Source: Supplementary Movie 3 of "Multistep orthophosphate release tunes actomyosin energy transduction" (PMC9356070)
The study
The authors ask how release of phosphate (Pi) from myosin II relates to the powerstroke, the lever arm movement that generates force. They combine molecular modelling, single-molecule fluorescence, a mechanokinetic model and high-speed atomic force microscopy (hs-AFM).

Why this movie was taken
It is one of the hs-AFM recordings with ADP, without added vanadate or para-aminoblebbistatin. Purified rabbit skeletal actin filaments lie on a mica-supported lipid bilayer with heavy meromyosin (HMM, two-headed myosin fragment); in the set-up drawn, the two heads of one HMM are bound to two roughly parallel filaments. There is no fluorescence; brightness in the hs-AFM image reports height. Top row: a, hs-AFM image with scale bar (length not stated for this movie); b, processed version (the paper describes a 3D surface plot with isoline filter); c, the same with green lines along the filaments and lever arms, and a clock (0.3 to 30.9 s in the frames seen). + marks the barbed end. Below: static atomic models of F-actin and myosin-ADP, with the measured angle marked. The frame interval of this movie is not certain.

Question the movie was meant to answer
With ADP, how are the lever arms oriented relative to actin, and does this orientation change over time?

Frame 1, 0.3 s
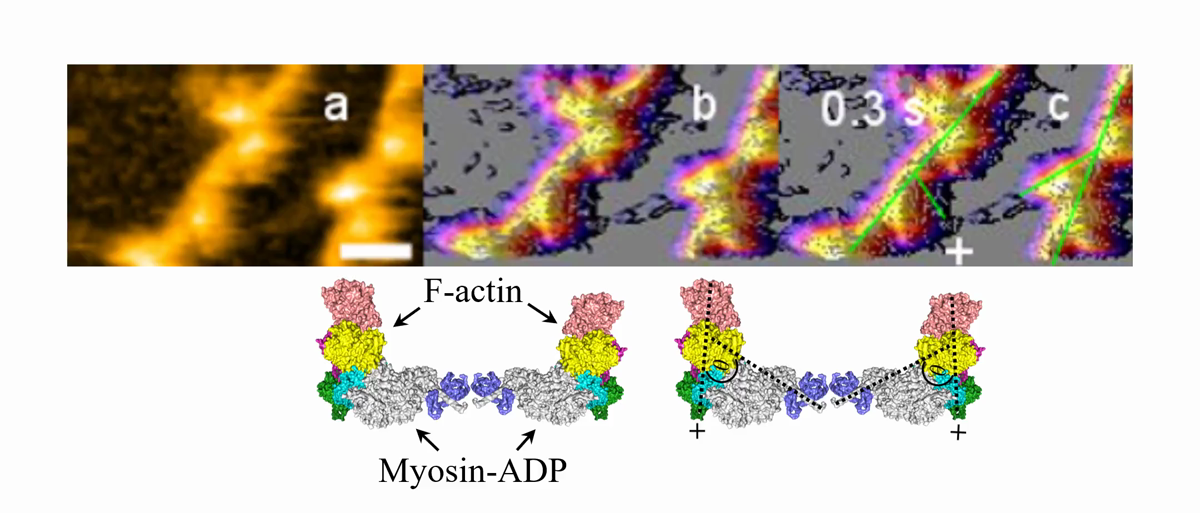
The system is a single-molecule version of muscle's force generator. HMM carries two motor heads, each with a catalytic domain that grips actin and a light-chain-stabilised lever arm, and the two arms converge on a common tail. In the normal cycle, ATP detaches a head and is hydrolysed; the head then rebinds with ADP and Pi, the lever swings toward actin's barbed end, and Pi, then ADP, leave. How Pi release is timed against that swing is the study's question. With ADP alone and no Pi analogue, heads should bind strongly in a post-powerstroke state, so this recording asks what orientation the lever arms adopt and whether they hold it.

At 0.3 s, two roughly parallel filaments each carry material projecting into the gap between them: a tall, well-defined lobe on one filament and a lower, diffuse one on the other. The authors' traced lever arms both slant toward the barbed end at acute angles to actin, as expected after a powerstroke, though the two angles look unequal. The arms do not visibly meet, so their membership in one HMM rests on the authors' assignment. Other tall spots along the filaments are probably additional bound heads. One frame cannot show whether these orientations are stable.

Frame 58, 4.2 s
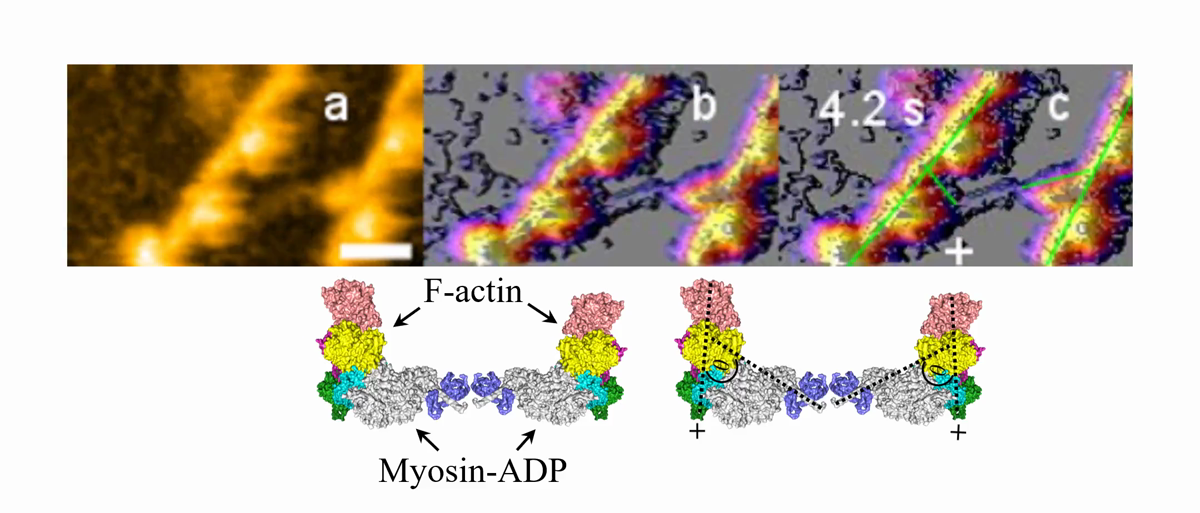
Both heads stay attached with their lever arms inclined toward the barbed end, as expected if ADP holds them in a post-powerstroke state. The left traced arm keeps nearly the same angle, about 70–78°. The right one stays near 40° until 3.3 s, opens to about 54° at 3.6 s and settles near 49°, without swinging toward the pointed end. Its tall, rounded lobe becomes lower and tapers into the gap by 2.7 s, before the arm opens, suggesting that the distal part is stretched or pulled while the motor domain keeps its grip. Untraced intervals, scanning drag and the blurred outline leave the exact angle uncertain.

A faint, low strand is already hinted at between the arm tips at 0.6–0.9 s, is not resolved while the right lobe is tall, and is clear from 3.3 to 4.2 s. This strengthens the assignment of both heads to one HMM, with the strand probably containing the head–tail junction. A second lobe on the left filament, nearer the pointed end, is also traced as a lever arm at 3.0 s, so another head lies within reach.

Between 3.0 and 3.3 s, a tall body on the outer side of the left filament disappears and the filament straightens there. A neighbouring HMM has probably detached or been displaced, possibly by the probe. The head pair in question persists.

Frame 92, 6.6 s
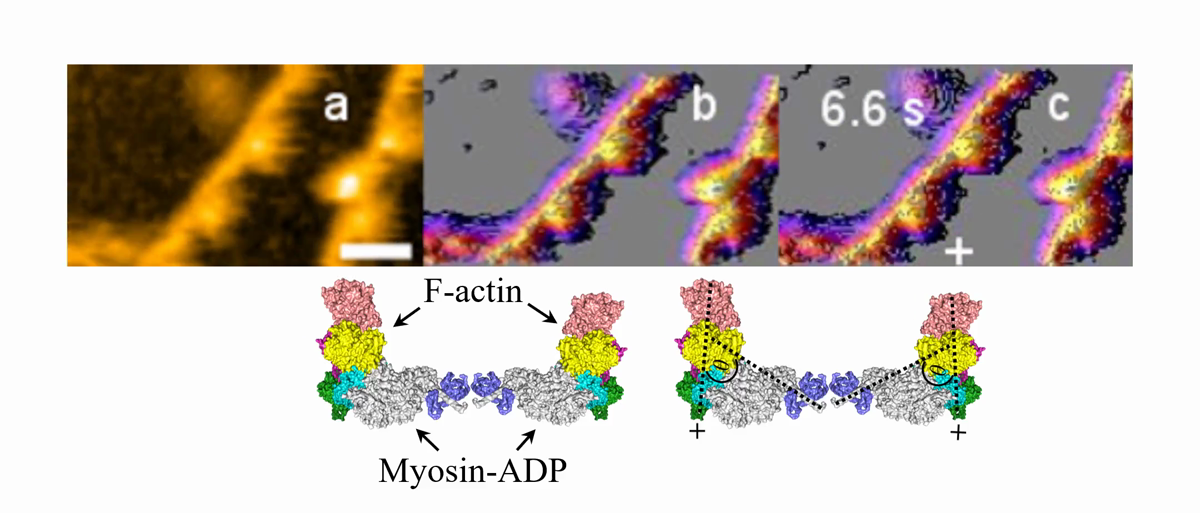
The head pair no longer shows a resolved bridge, though strong binding to the right filament persists. The low strand between the arms is thin at 4.8 s and already gone at 5.1 s, while the right arm's lobe recovers its tall, rounded form. This fits relief of tension, perhaps because the left head let go. Alternatively, the flexible junction simply became too low or mobile to resolve.

The right arm closes from about 52° at 4.5 s to 39° at 4.8 and 6.0 s, with no reverse stroke. The left arm is less steady than before: it tilts to about 62° at 4.5 s, then lies at or just past perpendicular at 4.8 s, drawn out along the strand, as if pulled across the gap; scanning drag could contribute. At 6.0 s the authors trace a different left head, the pointed-side neighbour already marked at 3.0 s, at about 56°. That is a change of head, not a step, and the lobe of the original head is still at its site.

Near the left filament's barbed side, a tall body gives way to low, spread material, suggesting weakly held protein shifting around.

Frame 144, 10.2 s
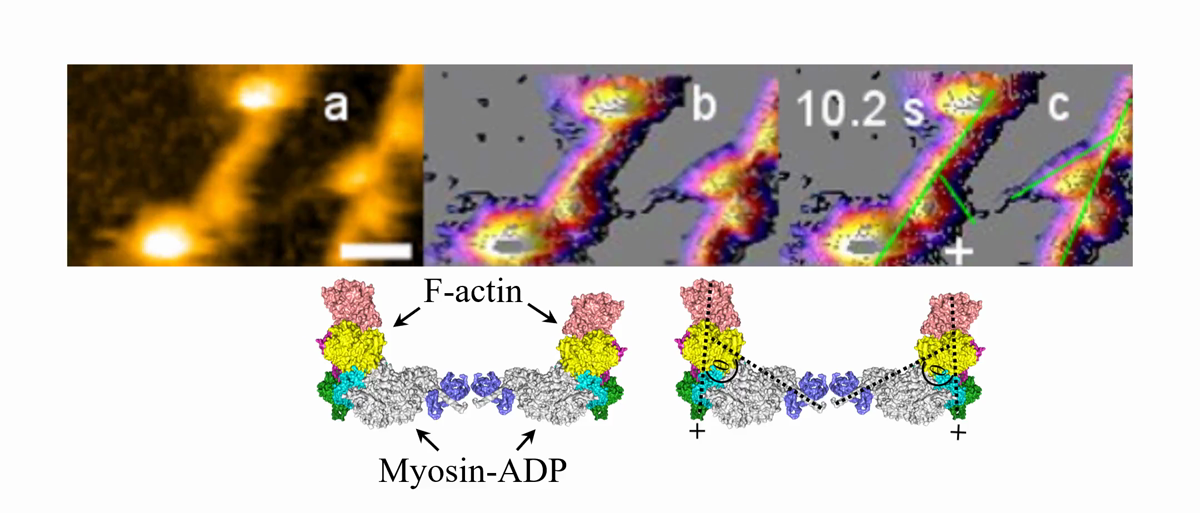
Two heads again appear joined across the gap, each with its lever arm inclined toward the barbed end. A faint, low strand reaches from the right arm toward the left filament at 9.9 and 10.2 s, and the right head's tall lobe has lowered and tapered along it. Shape and link thus change together, as around 4 s. This probably reflects tension through the shared junction, and it weakens my earlier idea that the left head had let go, though detachment and rebinding between frames remain possible.

The left filament carries two heads facing the gap, traced together at 7.8, 8.1 and 8.7 s, so traces that move between them are changes of head rather than steps. With no strand resolved, the barbed-side arm is mostly closed (about 36–43°, once 65°); when the strand returns it is more open, near 70°, while the right arm stays between about 34° and 49°. This fits an arm drawn out by its link, without stroke reversal, though the cases are few.

A tall body appears toward the left filament's pointed end at 9.9 s, and the pointed-side head is lost by 10.2 s. Over the same time, low, spread material at the barbed side gathers into a much taller body. HMM is probably detaching, being swept along by the probe, or clustering.

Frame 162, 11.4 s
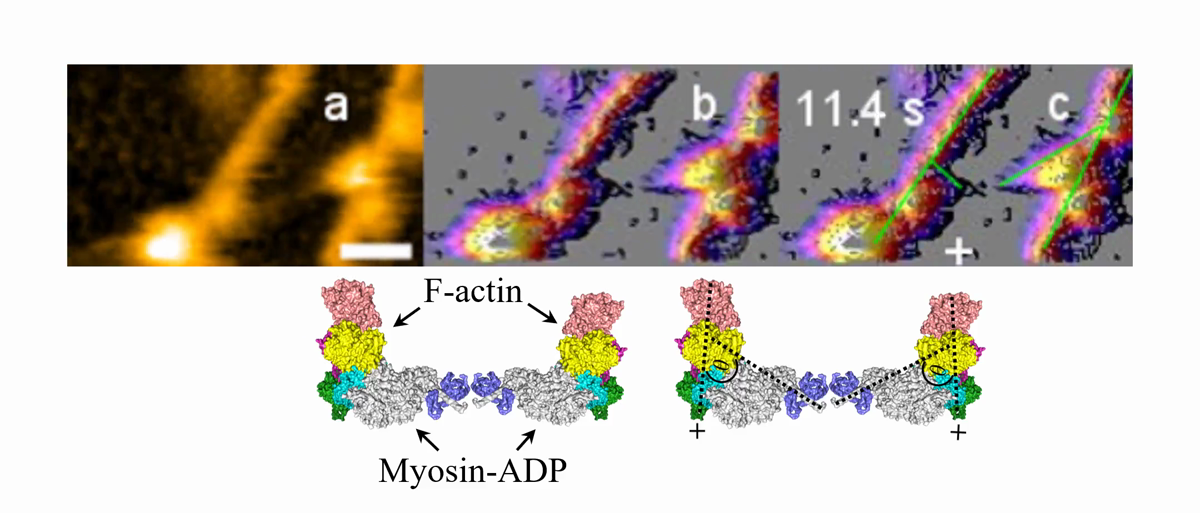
The HMM pair stays bound with both lever arms toward the barbed end, but the two arms behave differently. The right arm holds nearly the same acute angle, about 32–36°, in every trace, as expected of a strongly bound ADP head after its powerstroke. The left arm is untraced at 10.5 s, lies at about 75° at 10.8 s, steepens toward actin to about 61° at 11.1 s and opens to about 82° at 11.4 s. Reversal within a fraction of a second looks like flexing, or uncertainty in a faint, short outline, rather than a stroke.

The low strand between the heads fades at 10.5 s, is not resolved at 10.8 s, returns at 11.1 s and is broken and diffuse by 11.4 s. It returns beside a compact right lobe and breaks up as that lobe becomes pointed, which weakens my earlier link between lobe shape and tension. The junction is probably just flexible and intermittently resolved.

Toward the left filament's pointed end, the tall body stretches sideways at 10.5 s and is gone by 10.8 s, probably an HMM detaching or being swept off by the probe.

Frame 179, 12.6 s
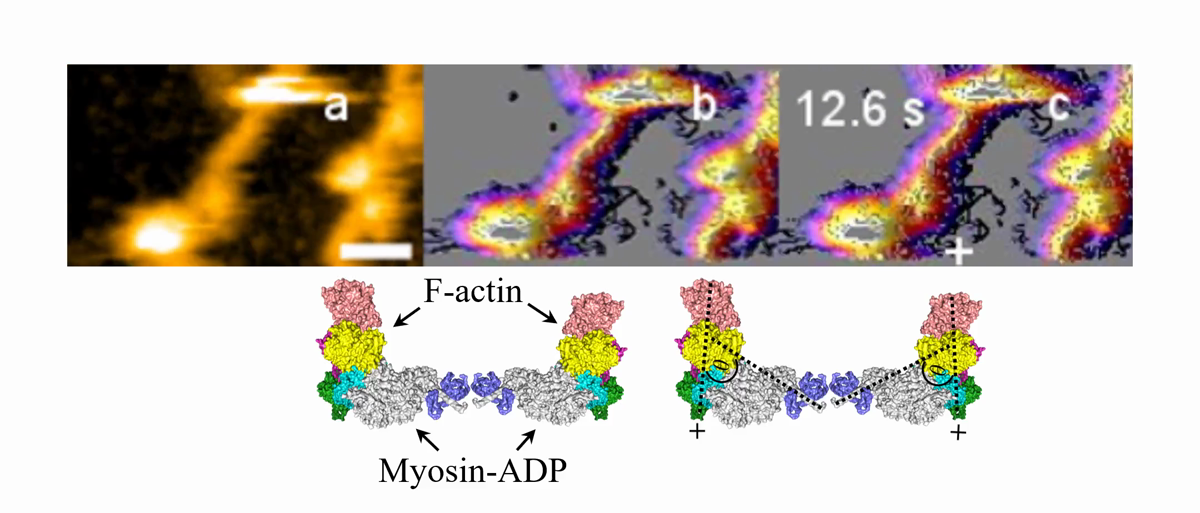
The right head keeps its strong ADP-type grip, its lever arm acute toward the barbed end (about 32–41°) in every trace through 12.3 s, while the left arm looks much looser. The left arm is untraced at 11.7 s. At 12.0 s its short trace lies clearly past perpendicular, at about 104°, continuing the opening seen at 11.4 s. It points along the faint material that joins it to the right head, so pull from the partner through the shared junction seems likelier than a reversed stroke. ADP alone offers no obvious way to regenerate a pre-powerstroke state. Thermal bending or an uncertain outline could add to the angle.

A faint strand again reaches from the right arm toward the left filament at 12.0 and 12.3 s, as the right lobe tapers. It is not resolved at 12.6 s, when the lobe is compact, consistent with an intermittently resolved junction.

At 12.6 s a very tall body appears toward the left filament's pointed end, drawn out along the scan. It is probably newly arrived, loosely held HMM or a protein cluster. No arms are traced then, so their angles remain undetermined.

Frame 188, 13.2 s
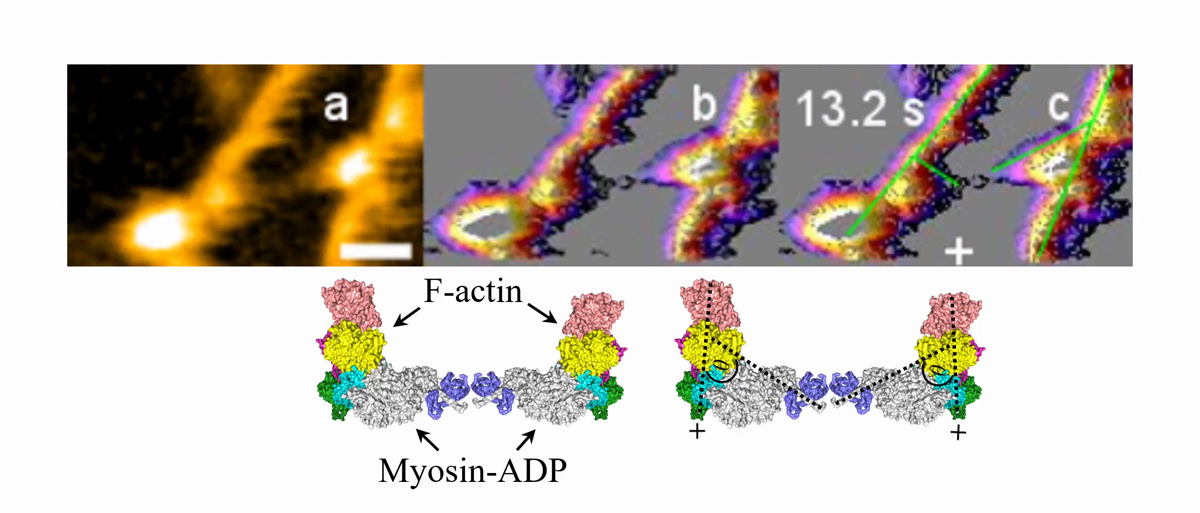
The HMM pair still bridges the filaments, with one head firmly post-powerstroke and its partner held in a less typical pose. The right lever arm keeps essentially the same acute angle toward the barbed end at 12.9 and 13.2 s, as expected of a strongly bound ADP head. The left arm, untraced until 13.2 s, again lies at or slightly past perpendicular. That repeats its pose at 11.4 and 12.0 s, so brief thermal bending alone now explains it less well. By 13.2 s the right lobe tapers and low, broken material nearly joins the two arm tips. The shared junction may therefore be pulling the left arm across the gap, although its short, faint outline leaves the angle uncertain.

The very tall body near the left filament's pointed end is gone by 12.9 s, leaving the filament continuous. It was therefore probably a transient, weakly held HMM or cluster that detached or was swept off by the probe.

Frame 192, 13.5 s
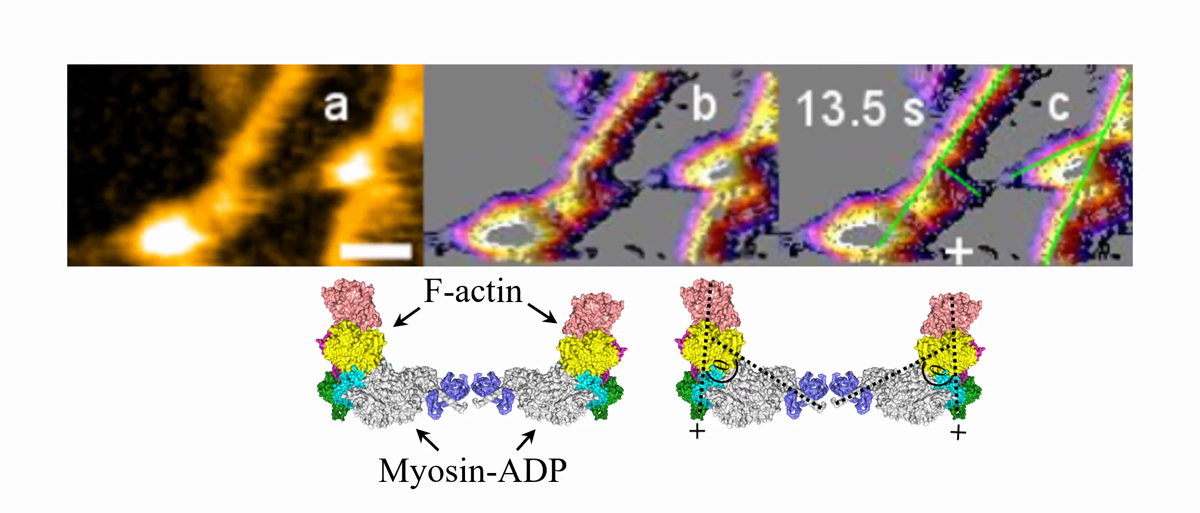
The two heads remain bound to their separate filaments, and their connection is now more convincing. The low, broken material seen at 13.2 s persists between the tip of the right arm and the left head, probably the shared head–tail junction. The left head also forms a taller, more distinct projection into the gap, so its pose is better supported than before.

The left arm now lies close to perpendicular, about 88°, rather than about 98° as at 13.2 s. So small a difference is near the uncertainty of a short trace, and the slight lean toward the pointed end at 13.2 s should be held loosely; the lean at 12.0 s was larger. The right arm keeps its acute angle, near 40°. Both attachment points shift along with their filaments, so this is drift, not stepping.

One strong-binding post-powerstroke head thus persists beside a more open partner, probably strained through their junction; a genuinely different lever state cannot be excluded.

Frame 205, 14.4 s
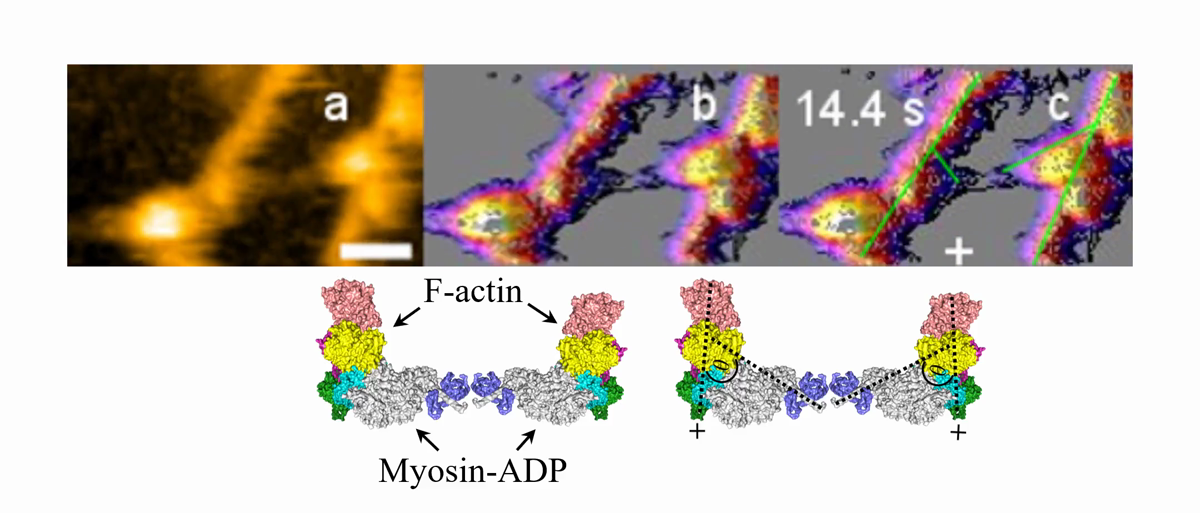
The left lever arm closes back toward the barbed end, so both heads of the HMM again show the post-powerstroke orientation expected with ADP. Its trace goes from near-perpendicular at 13.5 s to clearly acute at 14.1 s, and stays acute at 14.4 s, while the right arm barely changes. This recovery argues against a stable, different lever state in the left head. It fits an arm strained or flexing around one preferred orientation, and a second powerstroke is unlikely without ATP, though the short trace leaves the angle loose.

The junction is broken at 13.8 s, then spans the gap as thin, low strands at 14.1 and 14.4 s. The left arm therefore keeps its acute angle while linked, so a visible bridge alone does not pull it open.

The tall neighbour toward the left filament's barbed end stays bound, more compact by 14.1 s; its dimming is shared with the right head, so it probably reflects imaging contrast rather than lost protein.

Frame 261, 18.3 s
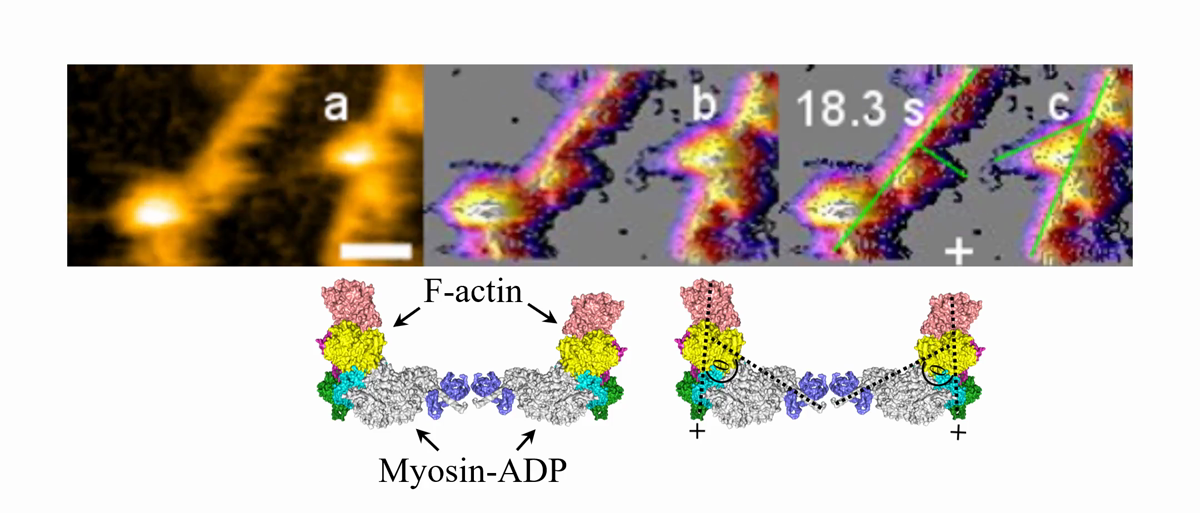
The right head's hold on actin looks less secure than my earlier notes implied, yet it returns to the same post-powerstroke pose. Its lobe is still tall at 15.9 s, collapses to a low, ragged remnant at 16.2 s, stays low and spread through 16.8 s, and is tall again by 17.1 s. The left filament's tall neighbour stays high throughout, so a general contrast loss is unlikely. The head may have been pushed down or stretched by the probe, or may have briefly let go and rebound; the remnant at its site favours continued attachment. Its traced arm stays near 40–47° before, during and after.

The left arm goes from about 74° at 15.0 s to perpendicular at 15.3 s, closes steadily to about 52° by 17.4 s, then opens to about 72° at 18.0 s and just past perpendicular at 18.3 s. Repeated excursions in both directions fit a compliant arm with no fixed angle better than a stroke. The thin junction still spans the gap at 15.0 s but is not continuous at 15.6 or 18.3 s.

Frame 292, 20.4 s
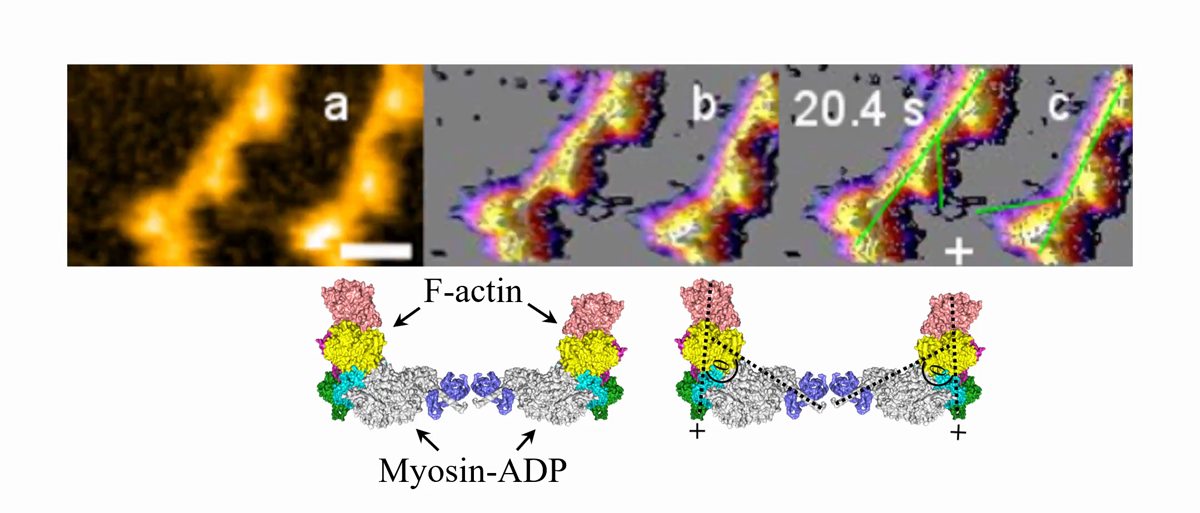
Until 20.1 s the ADP-bound heads repeat their earlier behaviour. The right arm keeps nearly the same post-powerstroke angle, 37–41°, while the left closes from perpendicular to about 63° at 18.6 s, opens to about 81° at 18.9 s and closes again to about 52° by 19.5 s. These fast reversals still fit a compliant arm. Links cross the gap at 18.6, 19.5 and 19.8 s, so the shared junction probably persists.

By 20.4 s, 0.3 s later on the clock, the arrangement changes abruptly. The right filament's heads keep their pattern but lie farther toward the barbed end by about one lobe spacing. The left filament and its tall barbed-side body keep their places, so the whole view has not shifted; yet new tall lobes now mark that filament. Either time is missing from the recording, with HMM rebinding meanwhile, or the right filament slid rapidly past the left. Motors drive a filament with its pointed end leading, so a slide in this direction would be passive, perhaps dragged by the probe. Whether this is the same pair is uncertain. Both traced arms remain acute toward the barbed end, the left about 40° and the right about 56°, so the post-powerstroke orientation survives.

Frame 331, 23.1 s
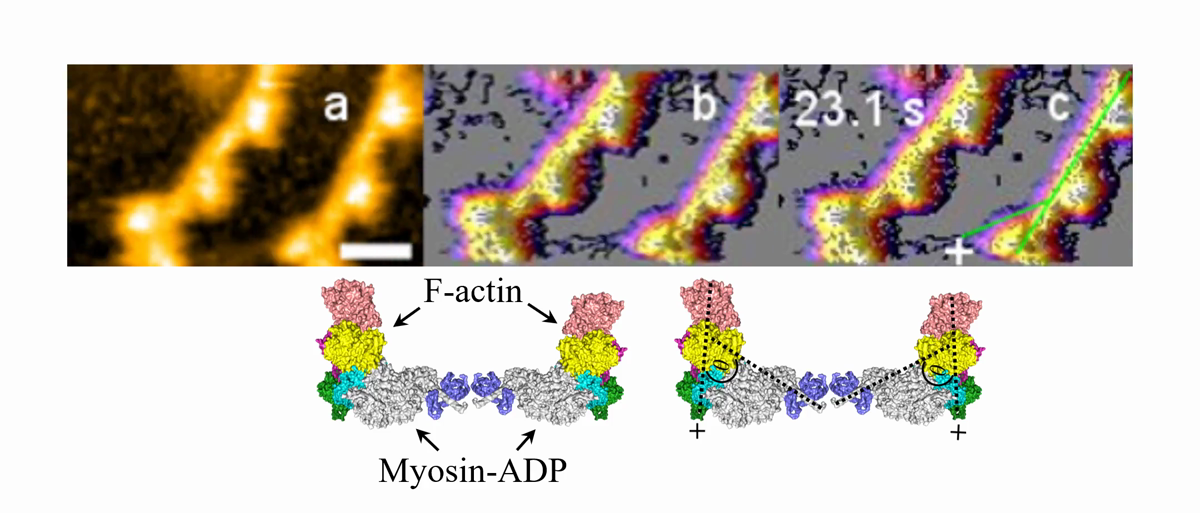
The HMM heads keep a post-powerstroke orientation in the new arrangement: every traced arm stays acute, toward the barbed end. The lobes on both filaments hold nearly the same places through 23.1 s. The 20.4 s change was therefore a single discontinuity rather than continuing filament sliding or stepping.

The right arm closes from about 56° to 36° between 20.4 and 20.7 s, then varies only between about 32° and 43°. Its head also becomes lower while its neighbours stay tall, so the arm probably settled as strain was relieved, though its height still fluctuates.

The left filament now carries three bodies along the gap. The authors trace the barbed-most one from 21.0 to 21.9 s (about 56–68°), but the middle one at 20.4, 22.5 and 22.8 s (about 40–53°); the pointed-side one is untraced. Those angles compare different heads, not one moving arm. Faint, broken material repeatedly spans the gap between the right head and the barbed-most left body, favouring these as one HMM's heads, but a second HMM could contribute.

